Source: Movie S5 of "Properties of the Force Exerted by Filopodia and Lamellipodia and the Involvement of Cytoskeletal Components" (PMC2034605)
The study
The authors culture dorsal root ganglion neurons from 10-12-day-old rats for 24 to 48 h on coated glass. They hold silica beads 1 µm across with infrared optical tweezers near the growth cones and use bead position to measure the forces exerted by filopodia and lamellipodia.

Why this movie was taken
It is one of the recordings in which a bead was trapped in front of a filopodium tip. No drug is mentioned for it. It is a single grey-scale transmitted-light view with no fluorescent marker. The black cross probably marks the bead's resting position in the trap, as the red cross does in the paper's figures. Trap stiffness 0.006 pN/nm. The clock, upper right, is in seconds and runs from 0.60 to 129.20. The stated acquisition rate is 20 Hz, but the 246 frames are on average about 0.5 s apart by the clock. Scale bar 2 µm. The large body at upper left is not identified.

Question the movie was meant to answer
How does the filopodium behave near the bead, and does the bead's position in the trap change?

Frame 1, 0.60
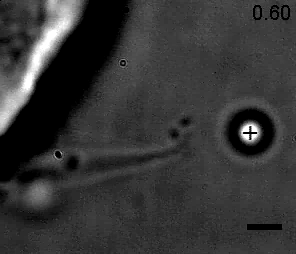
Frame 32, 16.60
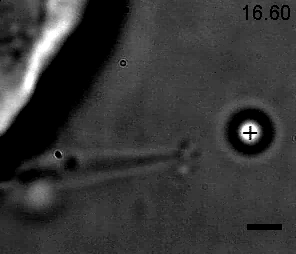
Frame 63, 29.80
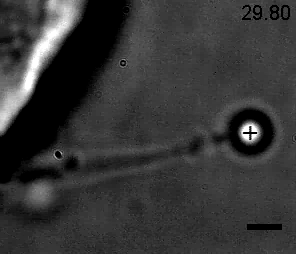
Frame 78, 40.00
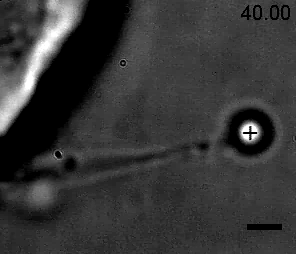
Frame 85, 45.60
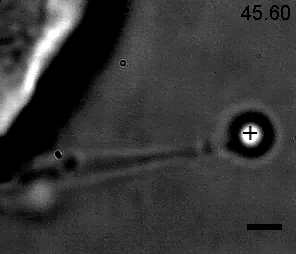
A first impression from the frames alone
The distal end bends too sharply for an intact actin bundle, so it may be a membrane thread or hinge with little or no actin core. Seen: before contact the two end bodies lie at right angles to the shaft, or partly folded back along it (clearest near 0.6 and 4.6 s), and then swing out in line with the shaft. The bends happen over about 1 µm or less and reverse within seconds, while the thicker shaft stays nearly straight. Established physics: bending energy in thermal units is persistence length x angle squared / (2 x length). With about 10 µm persistence length for one actin filament, a 90 degree bend over 1 µm costs roughly 12 kT and a near fold-back several tens of kT. A cross-linked bundle would cost far more. Inference: thermal motion alone should rarely fold even one intact filament this way. The end is therefore probably an actin-poor membrane tube, a local hinge where the core has ended or broken, or a thread carrying attached particles. This would explain why contact transmits so little force: the link may lack a continuous actin core for pushing or for coupling to retrograde flow.

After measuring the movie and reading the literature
Two swinging specks near a filopodium's tip
Two small specks swing widely at the end of one nerve-cell filopodium; in some frames (12 of 33 scored, 4 of 12 unobstructed) the shaft can be traced past them, which favours tethered particles over a folded actin-free tip but does not settle it.

The question is whether the end of this sensory-neuron filopodium folds so sharply that it cannot contain an actin bundle. The decisive test, an actin or membrane label, cannot be run on this movie, and the best available substitute gave a divided answer.

The motion is real. Before contact two compact bodies near the shaft end point up, backward, forward and down. In 18 clean pairs their axis spans +147° to -69°, with separation 0.85-1.32 µm. They change between dark and bright, so they also move in depth. The bead is steady to about 11 nm and the authors' own still shows the bodies.

What bends is less certain. In frames 39 and 41-43 the shaft runs past the off-axis inner body, with ridge grey level 28-32 against a background of 56-57 in the three measured. Frame 41 shows a short link to the shaft before its end. These frames suggest bodies hung on the filopodium. But counted over 33 frames with an off-axis body, a ridge continues past it in only 12; in unobstructed frames, 4 of 12. Two of the twelve contain a second dark body, and a tip out of focus could hide a real shaft in the others. A folded-back chain seen in projection is not excluded. The visible end also wobbles, with one steep deflection in frame 47, so some distal flexibility is likely.

The bending-energy sum is correct for one filament, but it needs a continuous segment that no frame traces. A body on a loose tether can take any angle whatever the actin does. Nor would a true sharp bend show that actin is missing: filopodia hook and curl in S1, and tomography of growth cones finds a ~90° kink with filaments in it, although there the bend is nearer the base and the tip is well bundled.

The suggested consequence, very weak force transmission, is overstated. The bead jumps about 0.9 pN at frame 85 and the published trace for this experiment peaks near 1.8 pN, within the paper's usual range of about 1 and at most 3 pN.

The bodies were found in 0 of 4 other movies opened. The source shows them without comment in the text read and elsewhere warns of floating debris. Vesicles on filopodial tips are known in macrophages.

I put tethered particles or vesicles at 50%, a flexible actin-containing end at 25% and an actin-poor thread at 18%. The identity of the bodies, the tether and the driving force are untested, and all of this concerns one filopodium.

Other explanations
1. Flexible or kinked true distal segment that still contains actin (25%). For: distal wobble, steep kink in frame 47; no shaft past the body in 21 of 33 frames; a ~90° kink with filaments inside is known in growth cones. Against: 12 of 33 frames, most clearly 39, 41, 42.
2. Actin-poor membrane thread or beaded tip with swellings or budding vesicles (18%). For: beaded look, separation bounded near 1.1 µm, stays at the end, same 21 of 33. Against: nothing in the image reports actin or membrane; same 12 of 33 frames. If the thread hangs beyond or beside a normal tip, the filopodium itself need not lack a core.
3. Active bending, twisting or coiling (6%). For: hooks in S1; twist known. Against: discrete bodies, irregular jumps, steady proximal shaft.
4. Optical, compression or drift artefact (1%). Against: bead steady to 11 nm before contact and bodies present in the authors' still.
Not testable here: attraction of the bodies by the infrared trap after frame 55.

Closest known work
Nearest opened: PMC9068697 (passages). Neuronal growth-cone filopodia bend at fascin/cofilin transition zones; a ~90° kink is seen by tomography with filaments in it. Same: sharp bends in growth-cone filopodia. Differs: hippocampal, labelled, bend nearer the base while the tip is fascin-bundled; no end bodies. 
PMC8960877 (opened, passages): filopodia rotate, buckle and coil by actin twist; whole-shaft motion, no end bodies.
PMC10585809 (opened, passages): vesicles grow at macrophage filopodial tips while still connected, then shed; no swinging mechanics.
PMC2034605 (source, opened): shows the bodies without comment.
PMC8448080, PMC11257967, PMC3605414: search listing only.
Left as new: only a description of two bodies swinging through large angles at one DRG filopodium end; no new mechanism is shown.

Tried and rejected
- First draft rested the tethered-particle reading on four picked frames; the 33-frame count (12 yes, 21 no; 4 of 12 unobstructed) went against a strong form and lowered it from 70% to 50%.
- Contrast along the extrapolated shaft axis, all frames: contaminated by blobs and shaft deflection, and weak at x=180-200 in frames 4-10, against a clear shaft there.
- Automatic angles: include false minima; rough range only.
- Persistence length from shaft fluctuation: SD of 116 nm at x=170 mixes drift and support; not claimed.
- Noise, drift, compression: rejected.
- Same bodies in S1-S4: not found.
- Thermal mean-square-displacement test: not run.

